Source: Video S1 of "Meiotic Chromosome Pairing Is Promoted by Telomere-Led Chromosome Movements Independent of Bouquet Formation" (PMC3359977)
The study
The authors film telomeres in living budding yeast (Saccharomyces cerevisiae) in meiotic prophase, and study chromosome movement and homolog pairing in strains with altered links between telomeres and the cytoskeleton across the nuclear envelope.

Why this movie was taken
To compare four genotypes 4 h after transfer to sporulation medium. Top left, wild-type; top right, mps3-dCC (SUN protein Mps3 without its coiled-coil region); bottom left, mps3-dAR (Mps3 without its acidic region); bottom right, ndj1Δ (no Ndj1). Each panel is a field of about 20–25 cells, in greyscale. Both markers are GFP: lacI-GFP on lacO arrays beside the right telomere of both chromosome 4 copies gives one or two small, discrete spots per nucleus (one when the two are too close to separate); Tub1-GFP labels microtubules at the spindle pole, a larger, fuzzier spot. Each frame is a deconvolved thru-focus image, with depth projected onto one plane; one frame per second for 1 min. Scale bar 10 µm.

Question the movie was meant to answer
How do the telomere spots move over one minute in each genotype, and does movement differ between genotypes or between nuclei with one and two telomere spots?

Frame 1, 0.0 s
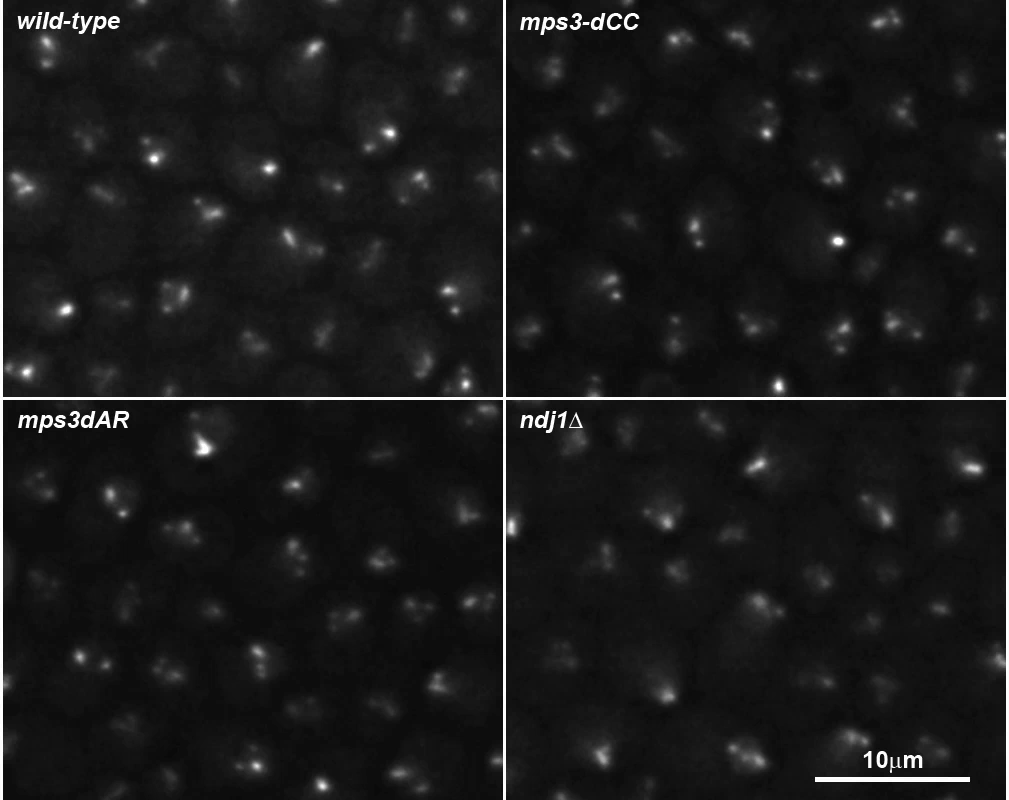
In meiotic prophase, budding yeast moves its chromosomes by their ends. In work from other studies, Ndj1 joins telomeres to the SUN protein Mps3 in the inner nuclear membrane, and Mps3 connects through Mps2 and Csm4 to the motor Myo2 and cytoplasmic actin cables (PMC7781623). Transport along the cables, or movement of the cables themselves, drags telomeres along the envelope, and the rest of each chromosome follows. This motion is thought to help homologs meet, or to pull apart wrong contacts and entanglements. The three mutants probe different parts of this linkage: Mps3's coiled-coil region, its acidic region, and Ndj1 on the telomere side.

At this moment, many nuclei in all four strains hold a broader Tub1-GFP focus at the spindle pole with one or two small lacI-GFP spots within about 1–2 µm, roughly the span of one nucleus. The tubulin is mostly a compact patch or short rod, with no obvious long spindle, which fits cells still in prophase. Two spots mean the chromosome 4 ends are apart; one could mean paired homologs, chance proximity, or overlap in the depth projection. Some telomere spots merge with the spindle-pole signal, so not every nucleus can be scored. Both configurations seem to occur in each strain, and a single frame cannot yet reveal whether their mobility differs.

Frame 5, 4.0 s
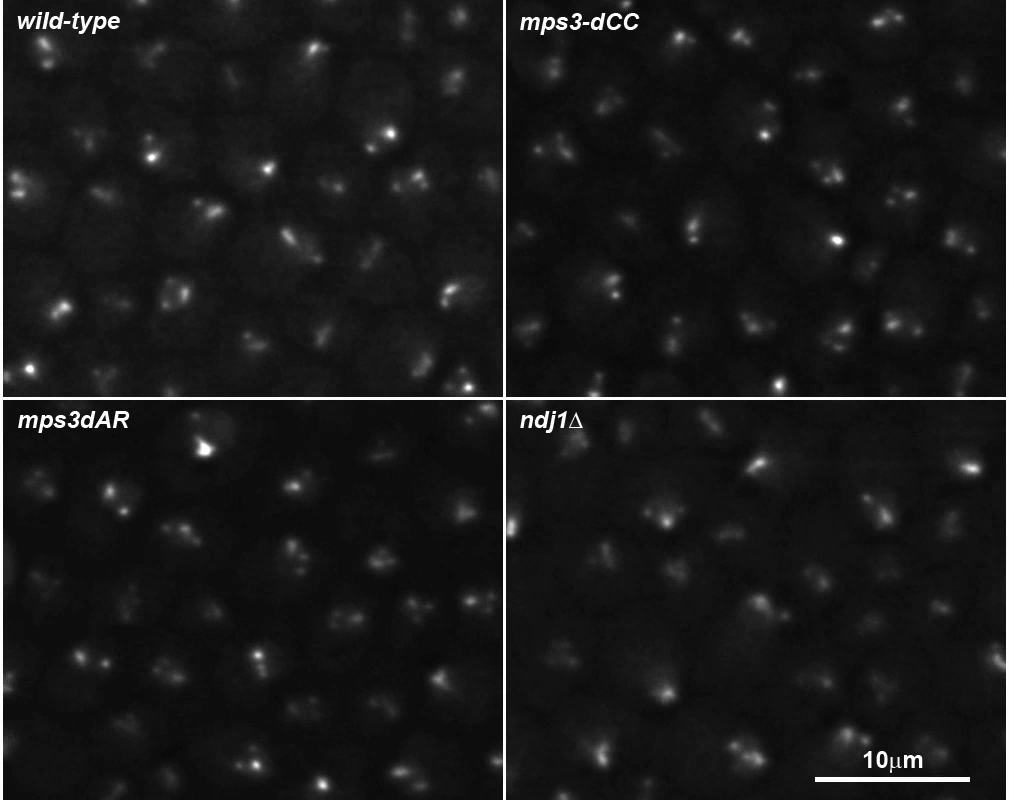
Wild-type telomeres are already making short, fast excursions while most of their neighbours barely move. In a lower-left nucleus, a single compact focus resolves within 1 s into two foci, which lie roughly 1 µm apart by 2–3 s and are closer and reoriented by 4 s. Most likely a telomere left the spindle-pole signal that had hidden it, so this is not evidence of homologs separating. In the left-edge nucleus, a joined wedge splits by 1 s, as its brighter part moves about 0.7 µm to lie 1.3 µm from its partner, and it stays split. In a third, near the right edge, the spot beside the pole closes up against it by 4 s. Such abrupt, unsynchronised steps fit intermittent pulling by actin cables, though the cables are unlabelled and nuclear rotation could contribute.

In the three mutants, most spots keep their arrangement and shift only slightly, as in mps3-dCC and ndj1Δ nuclei where one spot moves a fraction of a micrometre. That hints at weaker coupling, but many wild-type nuclei are quiet too, and 4 s is too short to rank the strains.

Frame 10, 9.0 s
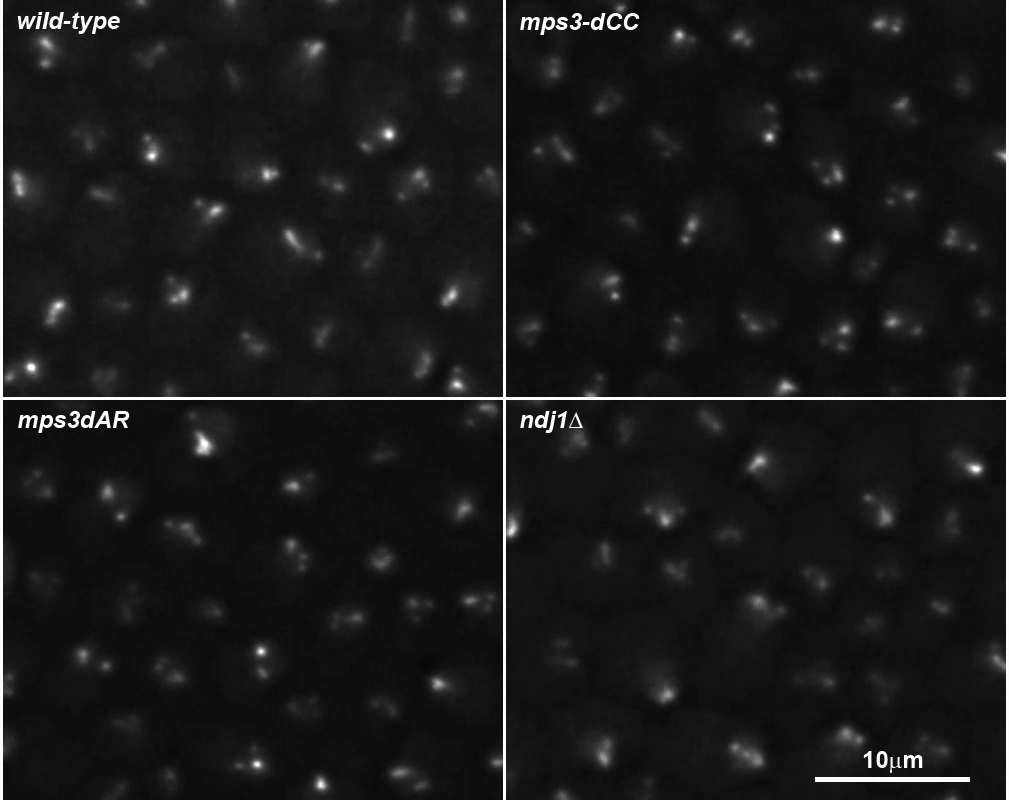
Wild-type telomeres keep rearranging around the spindle pole, and their moves reverse. In the left-edge nucleus, the two separated foci draw back from about 1.4 to 1.0 µm and join as one short rod by 9 s, so the wide separation was a brief excursion. In the lower-left nucleus, a third focus appears from 6 s: the bright pole now has two small spots in line with it, so both chromosome 4 ends are probably visible there, about 0.5–0.6 µm apart. In a lower-central nucleus, foci spread around a ring gather into a tight cluster over several seconds, while in another a small spot emerges beside the bright focus at about 8 s. Sustained approach in one nucleus and a quick step in another would fit actin pulling on envelope-attached telomeres, although nuclear rotation or movement in depth could also shorten the projected distances.

The mutants are not frozen. In one mps3-dAR nucleus, a spot and its neighbour separate more clearly by about 7 s, and an mps3-dCC pair tilts. Most ndj1Δ nuclei keep their arrangement, with only small shifts. These modest moves suggest residual pulling, diffusion or whole-nucleus motion. Wild-type still looks livelier, but too few nuclei have moved to rank the mutants or compare one-spot with two-spot nuclei.

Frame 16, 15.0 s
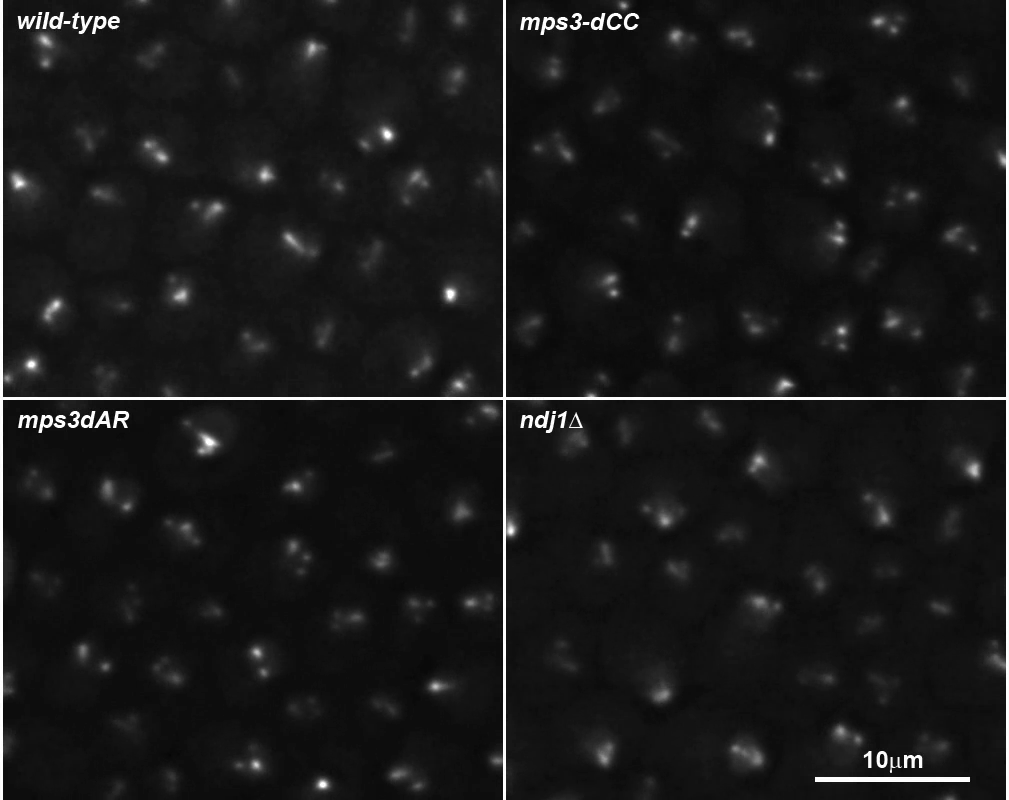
Wild-type nuclei still move in bursts. In one upper-left nucleus, the near-upright foci begin to tilt after 8 s; the largest step comes between 11 and 12 s, when the bright focus shifts about 0.4 µm while the small spot moves half as far, and the diagonal persists through 15 s. A brief pull followed by a pause fits a telomere or the whole nucleus being dragged by an actin cable; because the spacing hardly changes at that step, rotation is a strong alternative. The left-edge rod shortens further into a compact focus. Near the right edge, a spot stands slightly clear of the pole at 10–11 s, then the two round up into one focus by about 13 s and stay so. Telomere and pole signals now overlap in projection in both nuclei, and neither merger shows pairing.

The mutants retain some motion. A single compact focus in mps3-dCC gradually resolves into two, about 0.9 µm apart, in mps3-dAR a spot slides roughly 0.6 µm along the nucleus, and a few ndj1Δ clusters change shape slightly. These changes look mostly slower than the wild-type step, which suggests weakened rather than abolished force transmission, but the strains still cannot be ranked.

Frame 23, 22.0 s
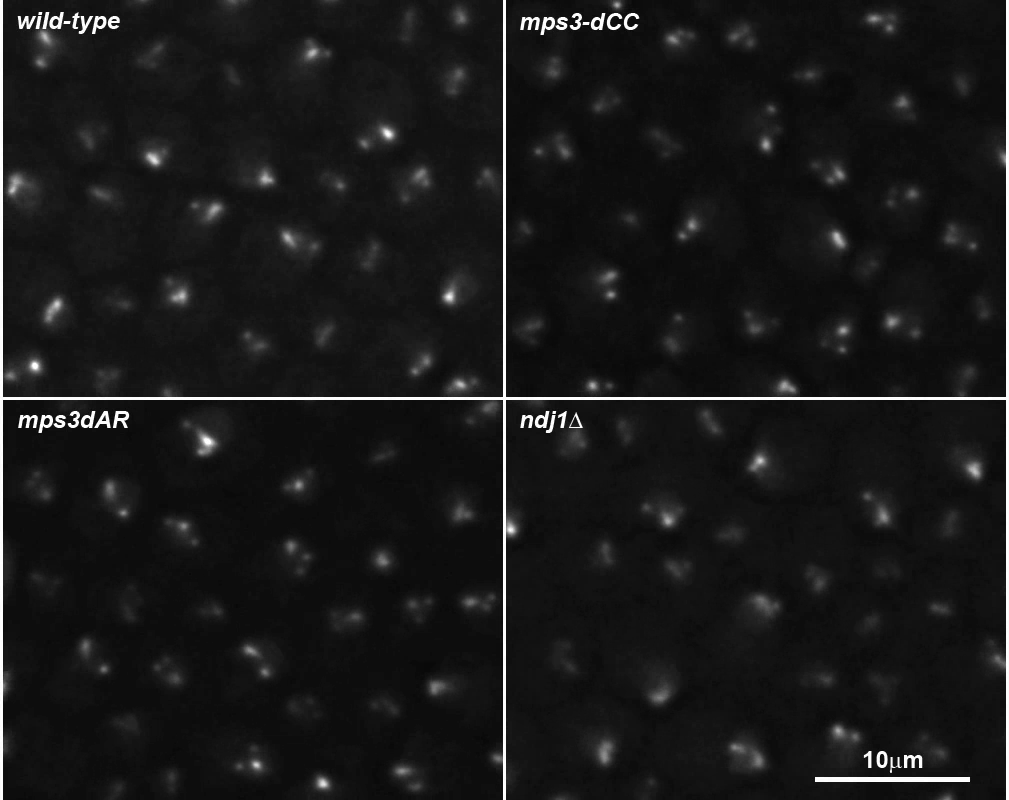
Wild-type telomeres keep being pulled together and apart, and the two mergers noted earlier have both come undone, one only briefly. The compact focus near the right edge broadens at 19 s, releases a spot that stands about 0.9 µm from the pole at 20–21 s, and takes it back by 22 s. The left-edge focus opens into a short arc by 20–22 s and is still open. Overlap with the pole signal was therefore transient in both, as expected if telomeres slide past it along the envelope. Meanwhile, the upper-left diagonal pair closes from about 1.3 µm apart at 15 s to a short rod at 20 s and one bright focus by 22 s. Because its foci converge in projection, rotation within the plane alone cannot explain it; telomere movement or tilting in depth could.

The mutants also make substantial moves. An mps3-dCC pair stays about 1 µm apart until 20 s, then collapses into a short rod within a second, and an mps3-dAR pair tilts by 18 s and widens to about 1.7 µm by 22 s. Fast rearrangement is thus not exclusive to wild-type, which weakens my earlier suggestion of mostly slower mutant motion. Most ndj1Δ nuclei still keep their arrangement, probably reflecting weaker telomere tethering.

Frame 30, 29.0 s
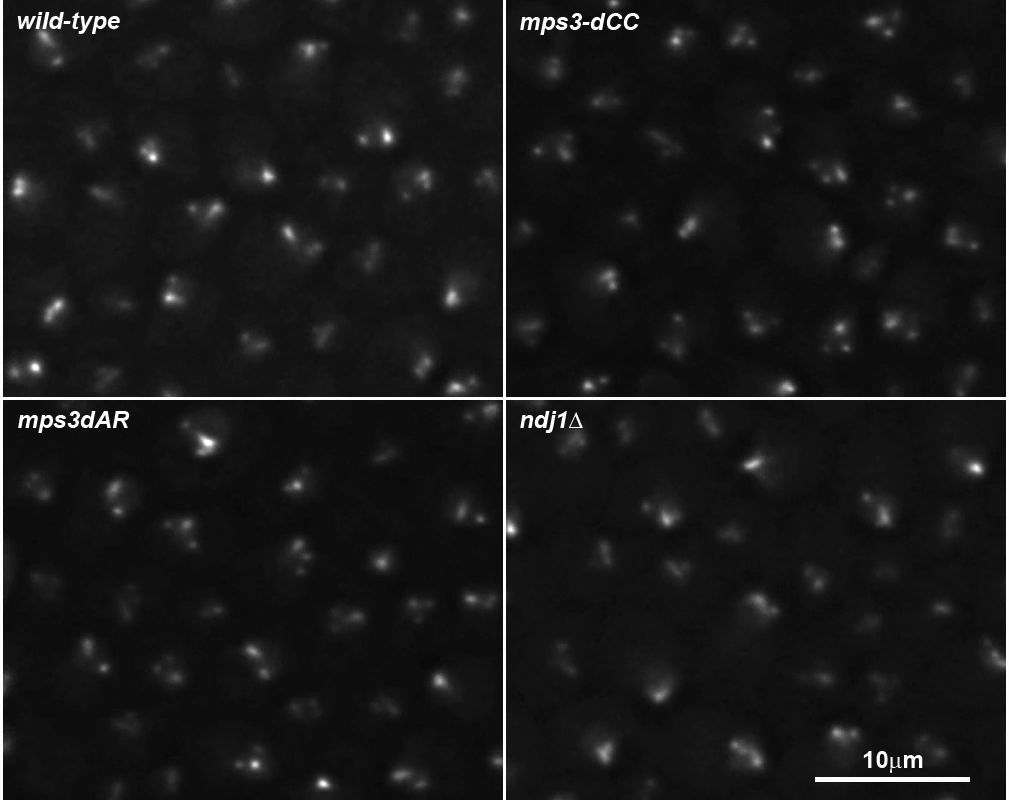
Telomeres in wild-type nuclei keep shuffling within the small span of one nucleus, and closed arrangements reopen. The upper-left nucleus, whose foci had merged at the end of the last interval, forks from 24 s into two small spots on different sides of the bright focus, about 0.6 and 0.9 µm from it at 26 s; three foci mean that both chromosome 4 ends are probably in view beside the pole. The left-edge arc tightens once more at 27 s. The lower-central cluster throws a spot out to one side within a second at 23–24 s, regathers and has its brightest focus on the opposite side by 28 s. Repeated pulls in changing directions would explain this, although nuclear rolling could also contribute. Such moves could bring chromosome ends together briefly without committing them to pairing.

The mps3 mutants also move substantially. One mps3-dCC rod splits into separate foci from about 24 s, while in another nucleus an outlying spot draws in by roughly 0.5 µm between 27 and 29 s. In one mps3-dAR nucleus, a spot leaves its cluster at 26 s and lies about 1.2 µm away by 29 s. One ndj1Δ cluster closes into a single focus at 25–26 s and reopens by 29 s, so the strain's quietness is only relative; residual attachment or whole-nucleus motion could account for it.

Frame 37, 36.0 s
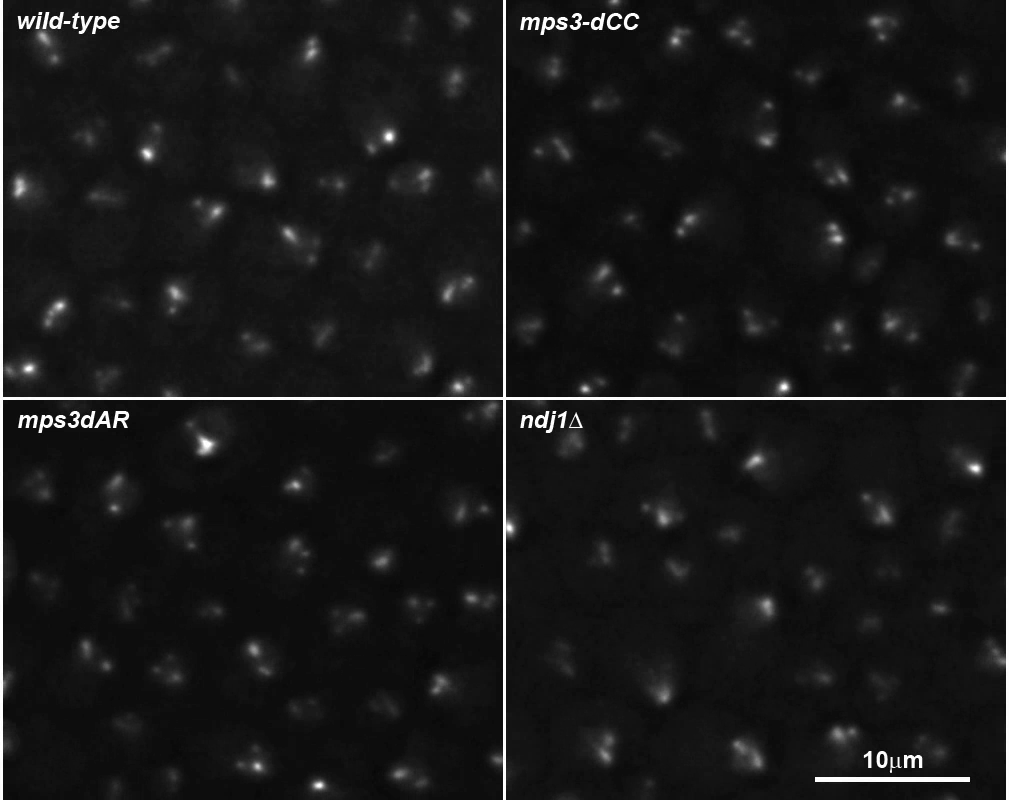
Wild-type telomeres continue to make bursts of movement around the spindle pole. Near the right edge, the compact focus only broadens until about 34 s; a spot then breaks away and runs about 0.8 µm per second for two seconds, ending 1.8 µm from the pole at 36 s. Such a fast, directed run fits transport of a chromosome end along actin, which elsewhere moves telomeres about 0.5 µm in half a second (PMC8656277). In the upper-left nucleus, a small spot ends well clear of the brightest focus, about 1.8 µm away, and in the lower-central nucleus the cluster compacts before a spot emerges on the opposite side by 33 s. Changing separations suggest chromosome ends sliding along the envelope rather than simple in-plane rotation; rolling in depth could contribute.

Mutant nuclei still rearrange too. In mps3-dCC, a joined rod separates into two foci by 36 s. Most mps3-dAR nuclei change only slightly, but in one a spot steps about 0.5 µm between 33 and 34 s. One ndj1Δ cluster, spread over about 1.25 µm at 29 s, shortens to about 1 µm by 32–33 s and then to 0.6 µm by 35–36 s. Losing Ndj1 therefore does not abolish large rearrangements, although residual telomere attachment, passive chromosome motion and whole-nucleus tilting cannot be distinguished here.

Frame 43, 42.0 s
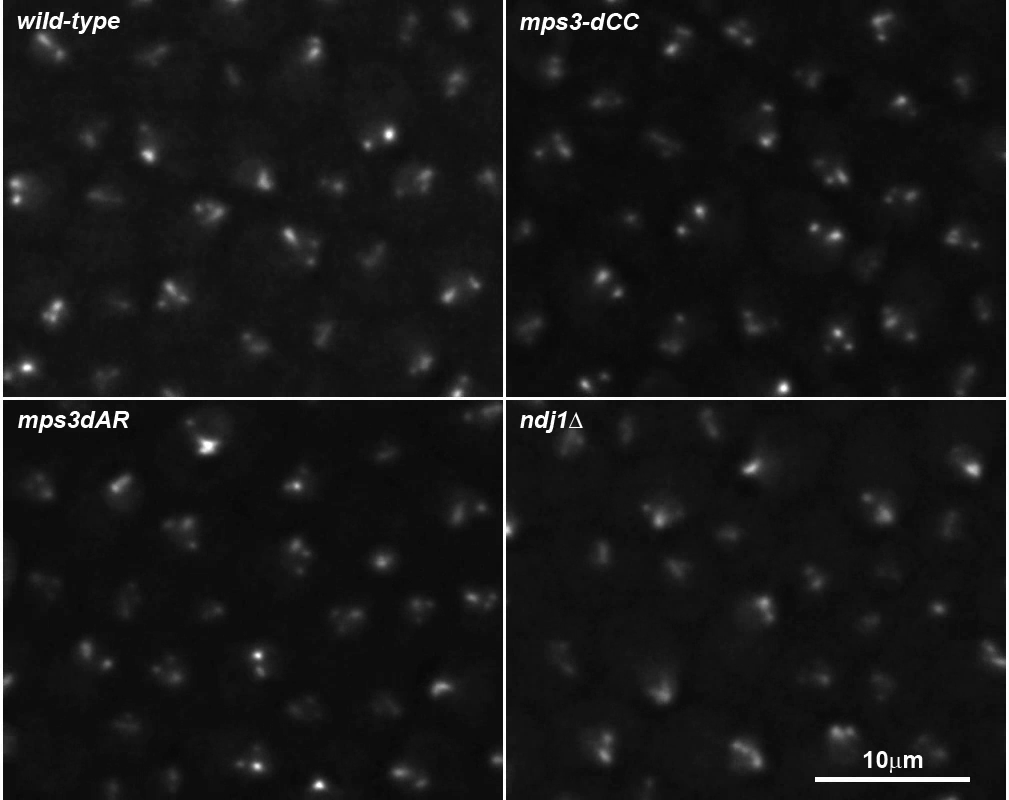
Telomeres in the mps3 mutants can move as far as those in wild-type. In one mps3-dCC nucleus, a pair draws out over several seconds from about 0.9 to 1.7 µm apart. In another, a spot about 1 µm from its neighbour leaps roughly 0.9 µm between 39 and 40 s, ends 1.5 µm away and stays there to 42 s. Only one focus changes place much in that jump, which argues against whole-nucleus rotation and for a pull on a single chromosome end. Mps3 without its coiled coil therefore probably still transmits force, at least occasionally. In mps3-dAR, one pair swings nearly upright by 37–38 s, and in another nucleus a spot 1.75 µm away runs about 0.5 µm per second from 39 to 41 s to join its partner as a rod.

Wild-type nuclei continue too: the left-edge focus splits between 37 and 38 s into two about 1.1 µm apart, and the lower-central cluster spreads again. Most ndj1Δ clusters only tilt or change shape slightly, but one rod shifts by about 0.5 µm between 38 and 39 s. Since its bright part moves, the spindle pole or whole nucleus probably moved rather than one telomere. These examples show what each strain can do, not how often; ranking them requires tracking every nucleus.

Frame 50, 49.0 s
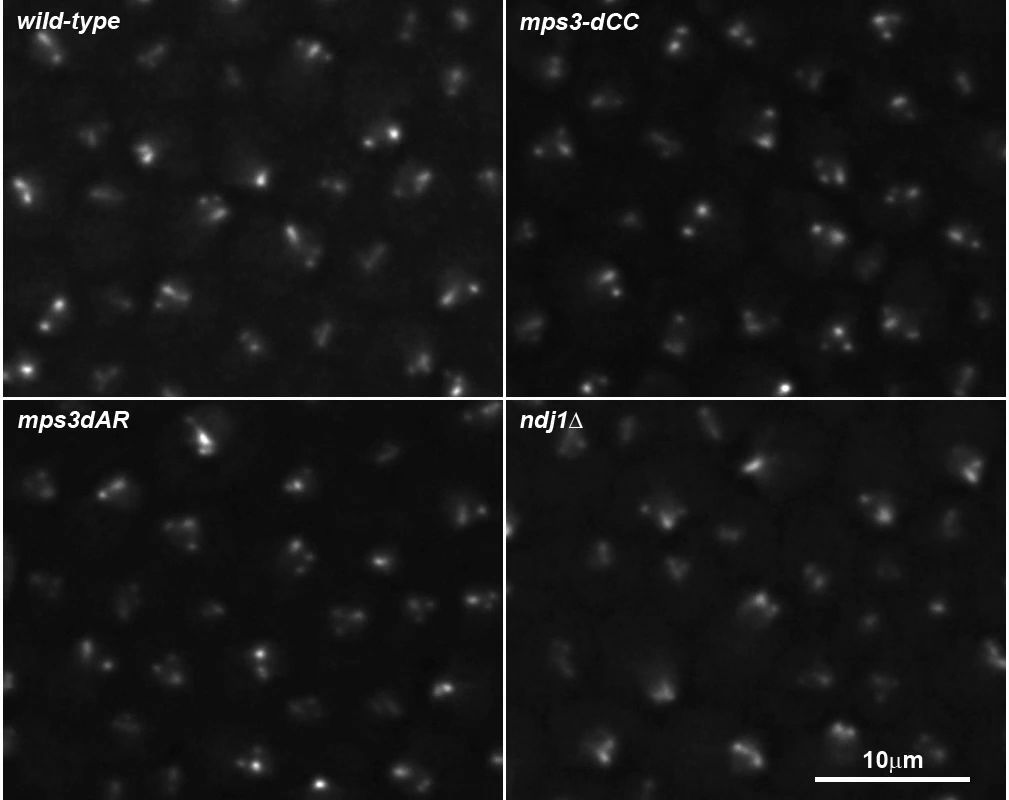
Wild-type telomeres still move back and forth rather than steadily in one direction. In the lower-left nucleus, the two small spots move together: they stand about 1.1–1.3 µm from the bright pole at 43–44 s, come back to about 0.9 µm by 46–47 s, then swing out to about 1.7 µm by 49 s. They stay within about 0.6 µm of each other, sometimes fused into one focus, so both chromosome 4 ends seem to be carried as a unit. That would fit paired homologs sliding along the envelope under repeated pulls, although they could simply lie close together and tilting in depth could contribute. The left-edge foci rejoin at 45 s and swing from upright to diagonal by 46 s, which rotation could explain, while the upper-left cluster compacts by 49 s.

In mps3-dAR, one short rod extends a small spot by 44 s that stays out, and a bright compact wedge stretches toward a faint outlying spot at 48–49 s. This could be telomere movement or a changing microtubule bundle, since both markers are GFP. In mps3-dCC, the widely separated pair keeps its spacing and only tilts, so that strain also pauses. Two ndj1Δ clusters broaden into several foci; in one, the brighter focus itself shifts about 0.5 µm between 44 and 45 s while its small neighbour hardly moves. Motion thus persists without Ndj1, whether active or passive.

